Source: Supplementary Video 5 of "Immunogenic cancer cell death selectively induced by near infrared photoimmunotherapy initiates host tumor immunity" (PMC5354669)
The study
The authors bind an antibody carrying a light-activated dye, IR700, to cells bearing the antibody's target, expose them to near-infrared light, and use live 3D microscopy and immune assays to study how the cells respond.

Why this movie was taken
It is one of the movies following single treated cells in 3D. The cell is a 3T3-HER2-GFP cell (mouse NIH3T3 fibroblast line carrying the HER2 gene), incubated with trastuzumab-IR700 (anti-HER2) for 6 h. Green is GFP inside the cell. A near-infrared laser (500 mW) was applied for 60 s during acquisition; when it starts in this movie is not stated. Imaging is by dual-view light-sheet microscopy (diSPIM), 40 planes 1 µm apart per view, one volume every 5 s. A single panel shows a 3D rendering; green speckle fills the box around the cell. The clock, read as min:s, runs from 00:00 to 08:10 over 99 frames. Scale bar 50 µm.

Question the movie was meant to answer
Do the cell's size, shape and GFP signal change during and after light exposure, and if so, how and when?

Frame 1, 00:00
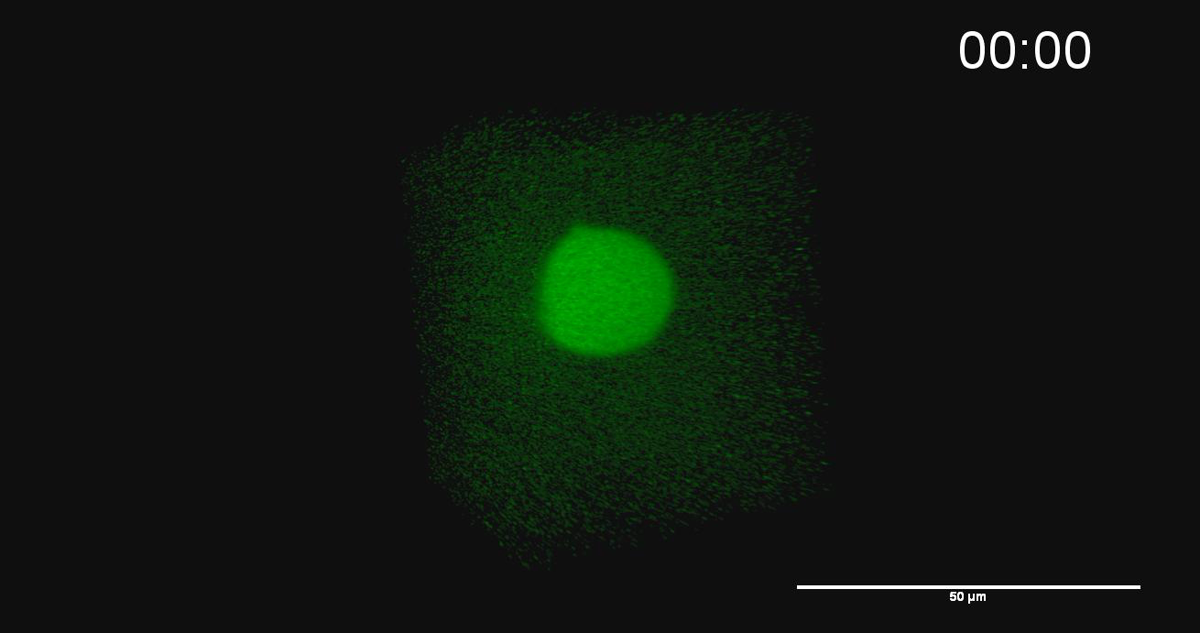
The cell is a single mouse fibroblast carrying human HER2 on its plasma membrane, and after 6 h with trastuzumab-IR700 it should bear the dye on surface HER2, with some conjugate probably internalised; neither is visible here. What we see is GFP, a small protein that diffuses freely if it is untagged and stays inside only while the membrane is sealed. Its signal therefore reports both the space the cell fills and whether the membrane holds. A living cell keeps its volume by pumping out sodium to balance the osmotic pull of its trapped proteins, while the actin cortex beneath the membrane sets its shape. Near-infrared light excites IR700 bound to HER2, so the experiment asks whether damage delivered at the membrane upsets that balance, through swelling, blebbing, or loss of GFP.

At this moment the cell looks intact. GFP fills it almost evenly to a smooth edge, with no blebs and no plume of GFP outside; the surrounding speckle is background. The cell is about 20 µm across and nearly spherical, apart from one small corner, perhaps a remaining attachment or protrusion. Such rounding suggests a weakly attached or recently plated fibroblast, though mitosis is possible. Nothing yet indicates light damage, and this is the baseline for volume and GFP retention.

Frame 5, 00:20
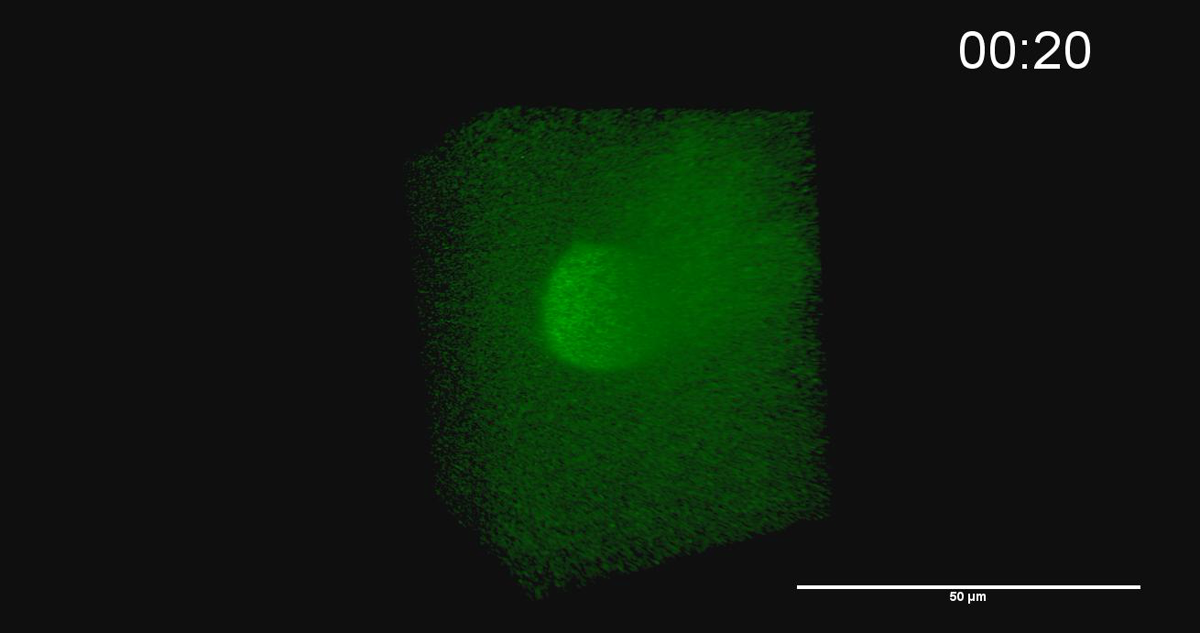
The cell holds its volume and its GFP through 00:15, staying about 20 µm across with the same smooth edge and small corner, so there is no sign of swelling, blebbing or leakage up to then. At 00:20 a haze appears within one 5 s volume, spreading to the box edges and hiding the cell's far side, while the near side keeps its outline and position.

This is probably stray near-infrared laser light reaching the detector, which would mark the start of exposure between 00:15 and 00:20. A burst of GFP fits less well. Free GFP crosses a 20 µm cell in seconds, so a ruptured cell should dim throughout rather than keep one half bright, and its contents would be strongly diluted in so large a volume. A local leak cannot yet be excluded. If the laser is the cause, IR700 on HER2 is now being excited, and the haze should clear after about 60 s; until then, GFP brightness is not a safe measure of membrane integrity.

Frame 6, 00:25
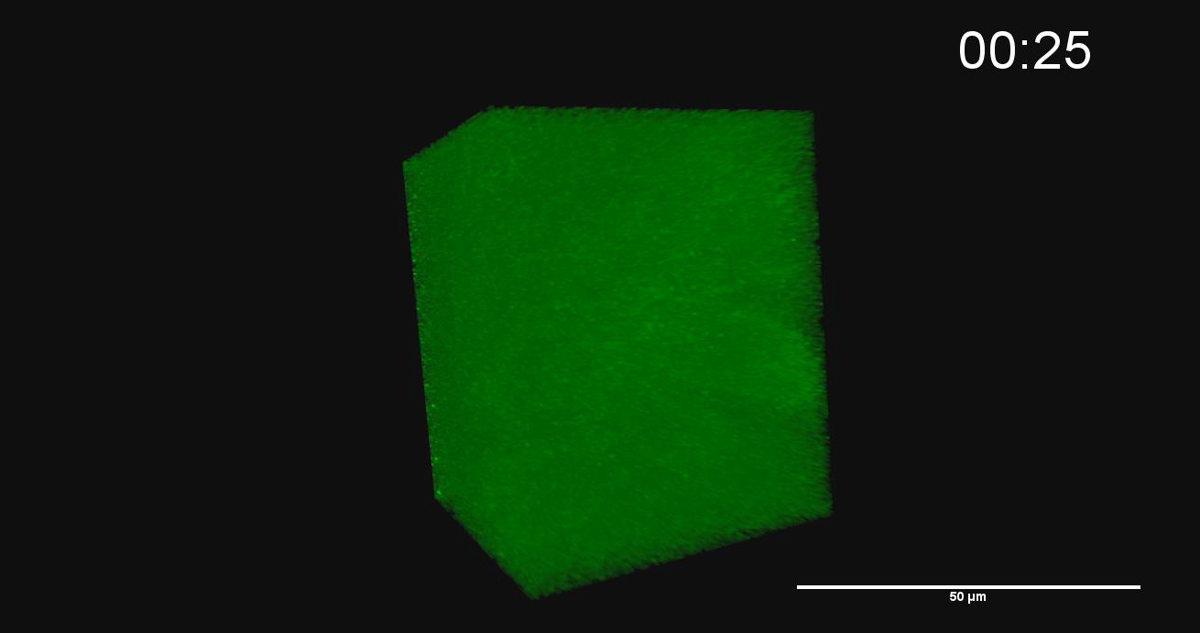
The cell is now hidden, so its volume, outline and GFP content cannot be read. Uniform signal fills the whole imaged box to its edges, which strengthens the case for stray near-infrared laser light over a leak. One 20 µm cell holds only a few percent of the box's volume, so even if all its GFP escaped, it would be diluted to a faint glow instead of this even brightness. The half-hidden cell at 00:20 also fits the laser switching on partway through that volume, after some planes had been recorded.

If so, IR700 on surface HER2 is probably absorbing light throughout this interval. In other work, excited IR700 generates reactive oxygen species and undergoes photochemistry that makes the conjugate more hydrophobic, damaging the membrane. Whether this cell's membrane is already leaking or swelling is unknown. The test is its size and GFP when the haze clears, expected near 01:20.

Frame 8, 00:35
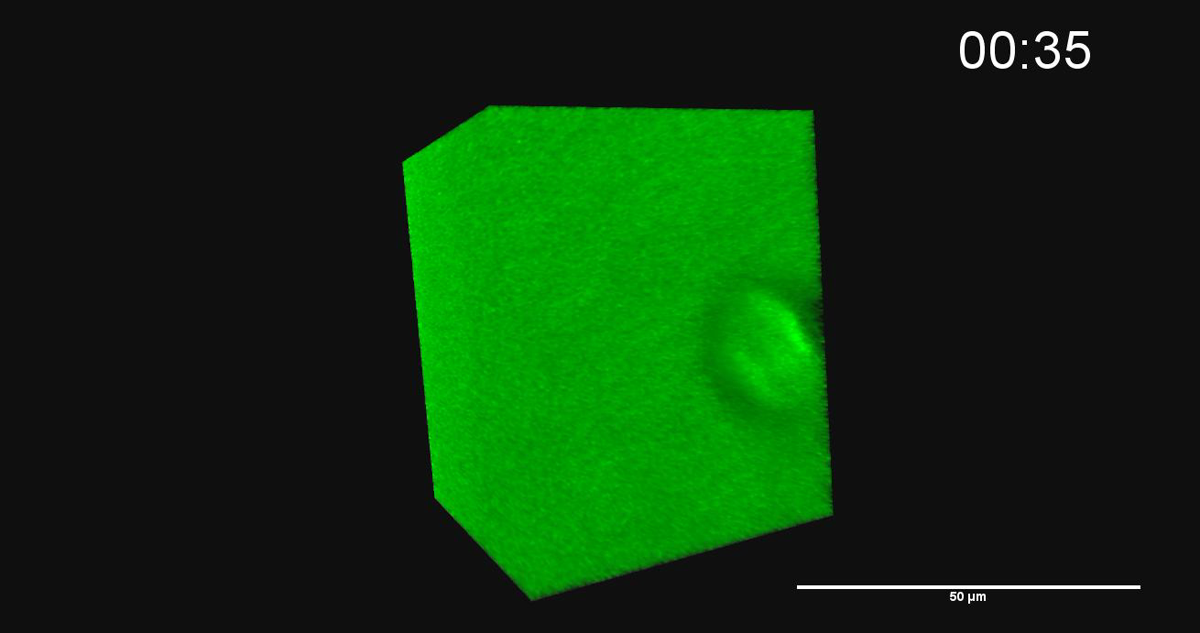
The cell itself is hidden at 00:35, about 15 s into the probable light exposure, so its volume, outline and membrane seal cannot be read. Where it lay at 00:15 there is no longer any contrast between GFP-filled cytoplasm and medium, because the glow is now brighter than the cell was.

The rounded pattern with a dark rim that sharpens between 00:30 and 00:35 is not safely the cell. It lies about 25 µm from the cell's last known place, and a rounded fibroblast does not travel more than its own diameter in 15 s. It is probably a light pattern, perhaps cast by the cell as it bends the laser beam, so its crescent and patchy interior say nothing about GFP redistribution or blebs.

The glow also rises far from the cell without a halo, which fits laser light and not leaked GFP. Damage at the HER2-bearing membrane is probably building: in other work, light splits off the ligands that keep IR700 water-soluble, and the conjugate turns hydrophobic and aggregates (PMC9027987).

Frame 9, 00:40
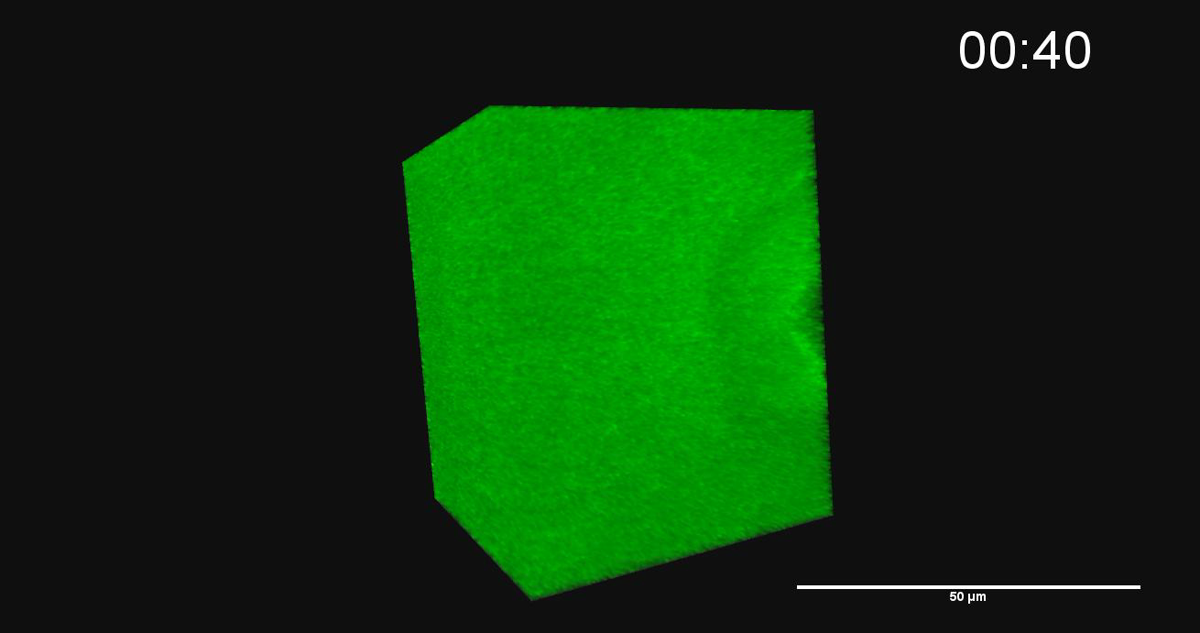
The cell remains hidden at 00:40, about 20-25 s into the probable light exposure, and neither leakage, swelling nor blebbing can be judged. No GFP contrast appears at the place where it was last seen.

The rounded pattern away from the cell breaks into faint, wider bands within one 5 s volume. This is neither rupture nor expansion of the cell, because that pattern did not mark the cell's own position; a change in how the laser light passes through the sample is enough to explain it. The surrounding glow stays about as bright and even, with no cloud fading outward as escaping GFP would give.

If IR700 has begun to damage the membrane, the first loss is probably the ion barrier, since sodium and potassium pass openings far too small for GFP. Such an early leak would show only as swelling, which the glow hides.

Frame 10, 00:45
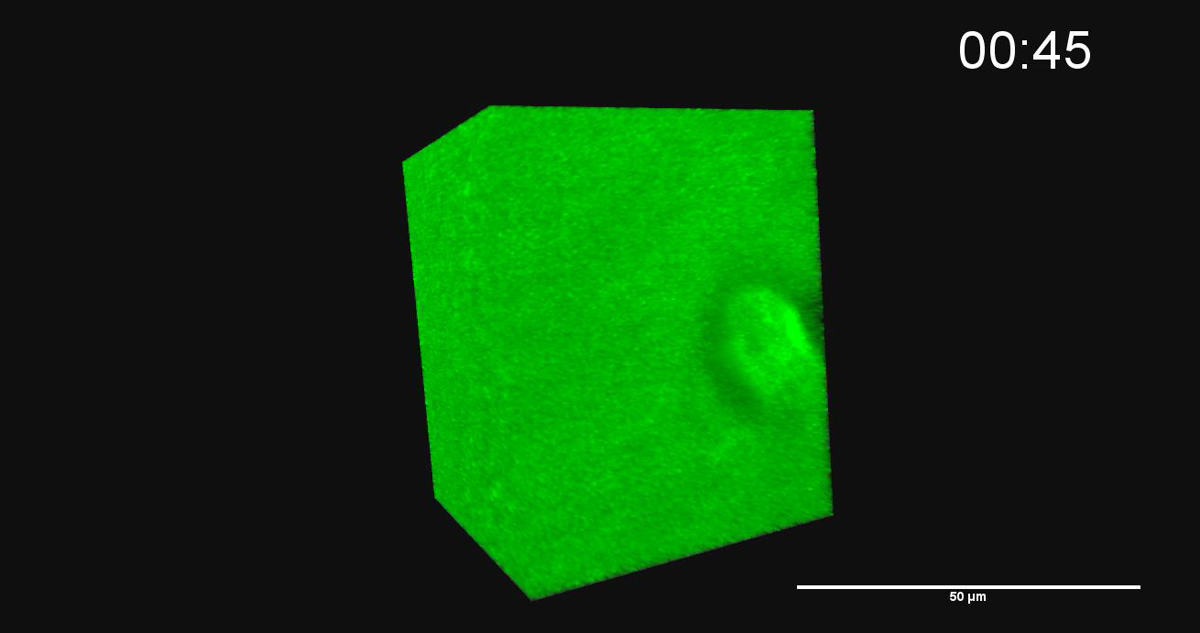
The cell is still hidden about 25-30 s into the probable light exposure, so nothing here measures its volume. The compact pattern has returned in the same place, about 25 µm from the cell, and its 16-17 µm bright part should not be taken as the cell's diameter or used to exclude swelling.

Its bright interior and small dark spot are likewise not evidence of retained GFP or of a vacuole. A true cell outline would need GFP contrast at the cell's own position, and none is present.

The glow brightens through the whole medium without a halo, so leakage remains unsupported. About half of the planned light dose has probably been delivered by now, and the state of the membrane is simply unknown.

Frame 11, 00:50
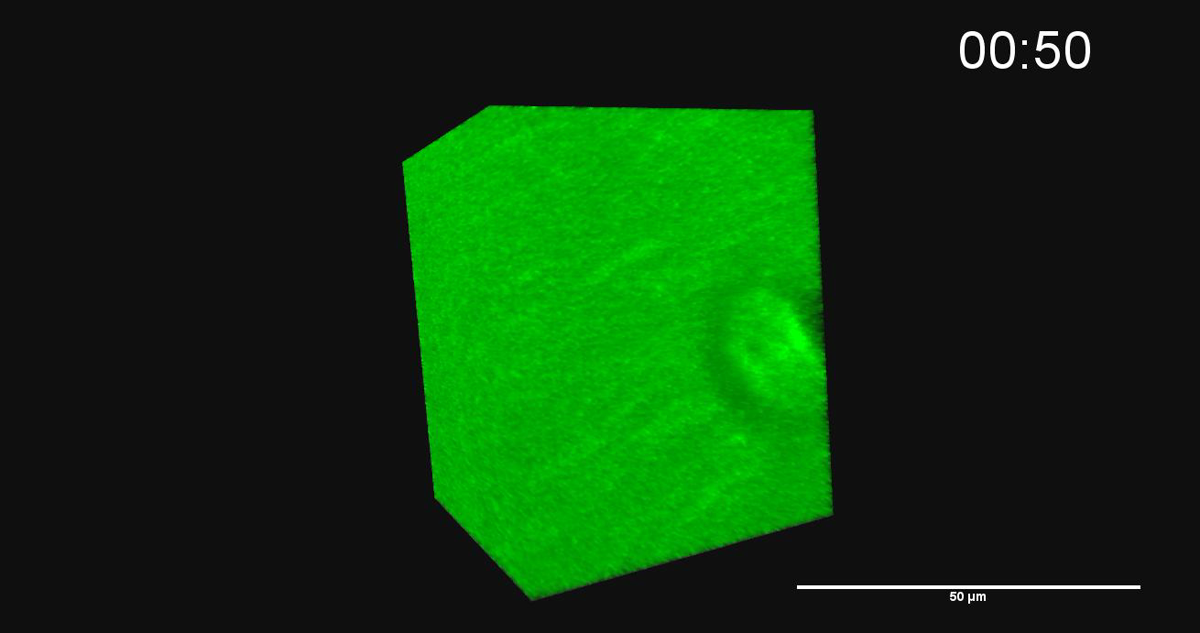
The cell's response cannot be seen about 30-35 s into the probable light exposure. Its own position still shows no contrast with the medium, so neither swelling nor its absence can be claimed.

The dark spot persisting for a second volume belongs to the pattern away from the cell, and need not be an organelle. Streaks now crossing the medium show that the laser light itself is uneven, which is enough to make such spots and rims.

No halo fades outward from the cell's position. If ions are already leaking in, the sodium pump could compensate for a time, and volume would rise only once the leak outpaces it; this is a guess that only the cell's size after the glow can test.

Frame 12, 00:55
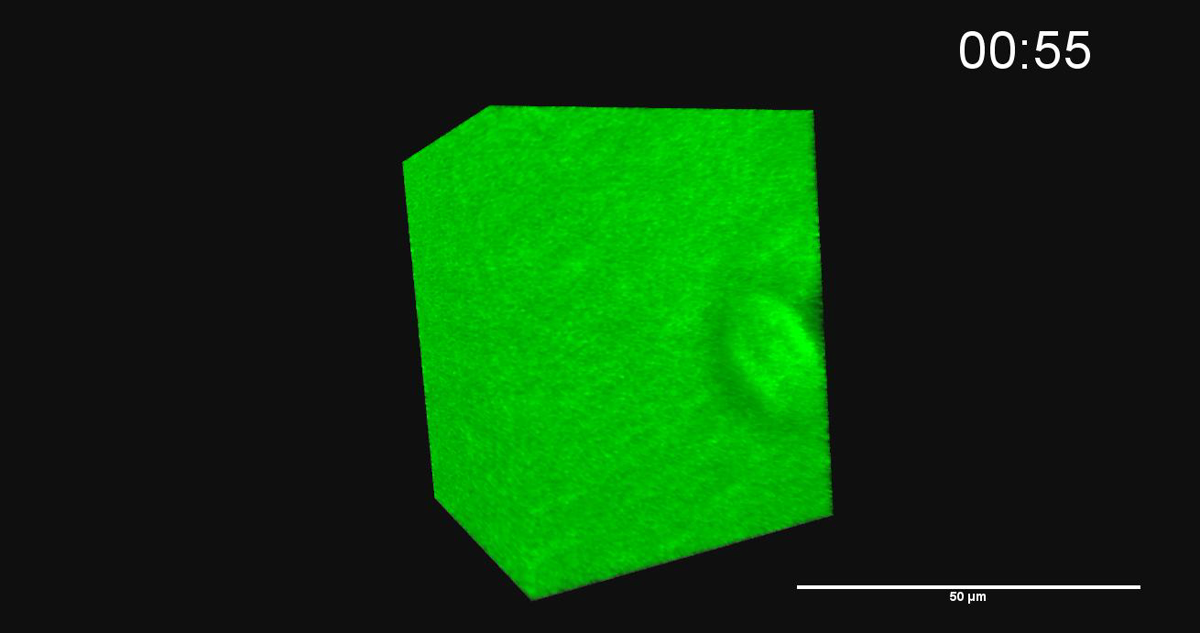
The cell remains unreadable about 35-40 s into the probable light exposure. The pattern away from it has become more oval and has lost much of its dark spot, while the streaks in the medium fade. These changes occur together, so they probably reflect shifting laser light and not a vacuole collapsing or the cell deforming.

The medium brightens again far from the cell and without a halo, which is not evidence of escaping GFP. Any swelling, bleb or slow leak that has started remains hidden.

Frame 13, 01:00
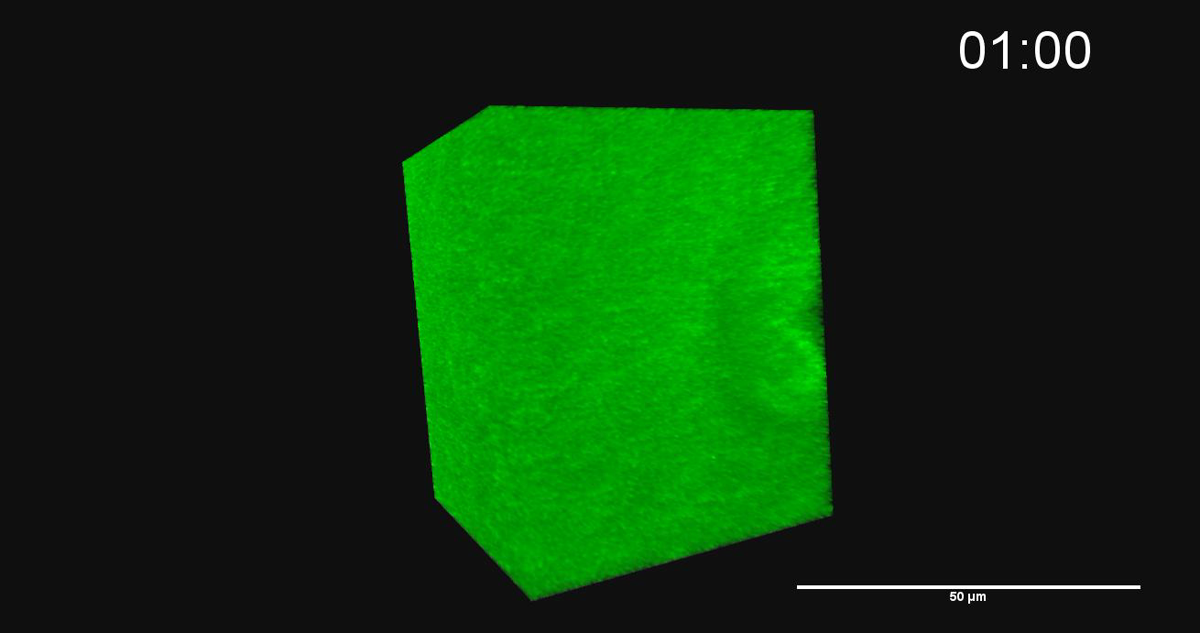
The cell's size and membrane state cannot be read at 01:00, about 40-45 s into the probable light exposure. The oval pattern away from the cell dissolves within one 5 s volume, leaving a faint dark arc and a bright patch. Because this pattern does not lie where the cell does, its loss says nothing about rupture, and the patch is not a bleb.

Rupture at this point is biologically plausible, since in related work some 3T3/Her cells had already burst when viewed at the end of a 64 s exposure (PMC5732807). But released GFP should form a cloud brightest around the cell, whereas here the medium dims slightly everywhere. The last usable view of the cell is still the one before the glow.

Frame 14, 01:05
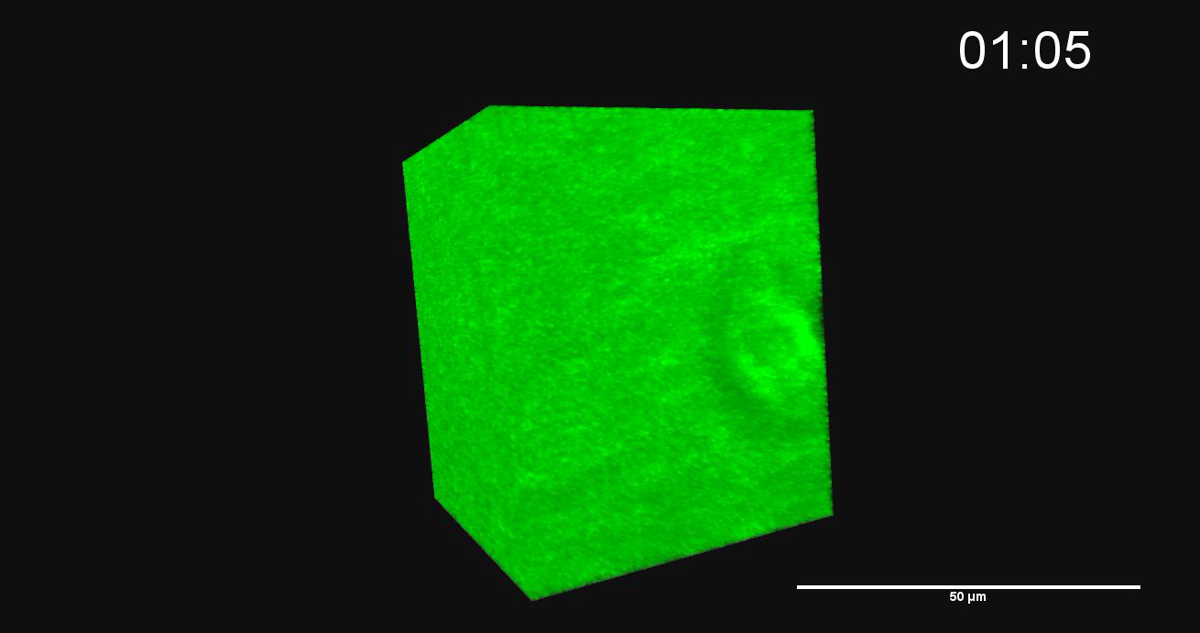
The cell stays hidden about 45-50 s into the probable light exposure. The pattern away from it returns within one volume, now as a bright ring around a dimmer centre; this is probably another arrangement of the laser light, and should not be read as a nucleus, a vacuole or GFP lost from the middle of the cell.

The glow rises through the whole medium without a halo at the cell's position. Most of the light dose has probably now been absorbed, so damage to the HER2-bearing membrane could be well advanced, but this volume neither supports nor excludes swelling, blebbing or leakage.

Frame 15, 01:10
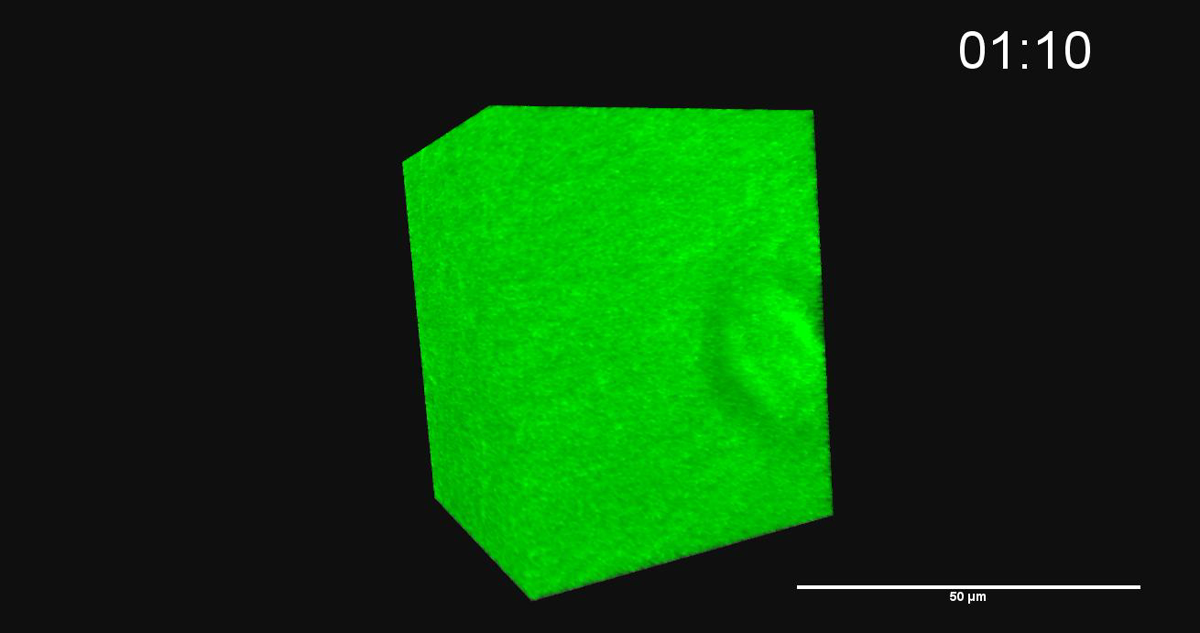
The cell's volume is still unmeasurable about 50-55 s into the probable light exposure. The pattern away from it spreads by 1-2 µm and its dim centre fills in, but this is not cell swelling: the pattern lies about 25 µm from the cell, and nearby streaks in the medium smooth out over the same 5 s.

The cell could well be taking up water by now, if IR700 damage has let ions in faster than pumps can remove them. That remains a guess until the cell can be seen again. No halo of GFP surrounds its position.

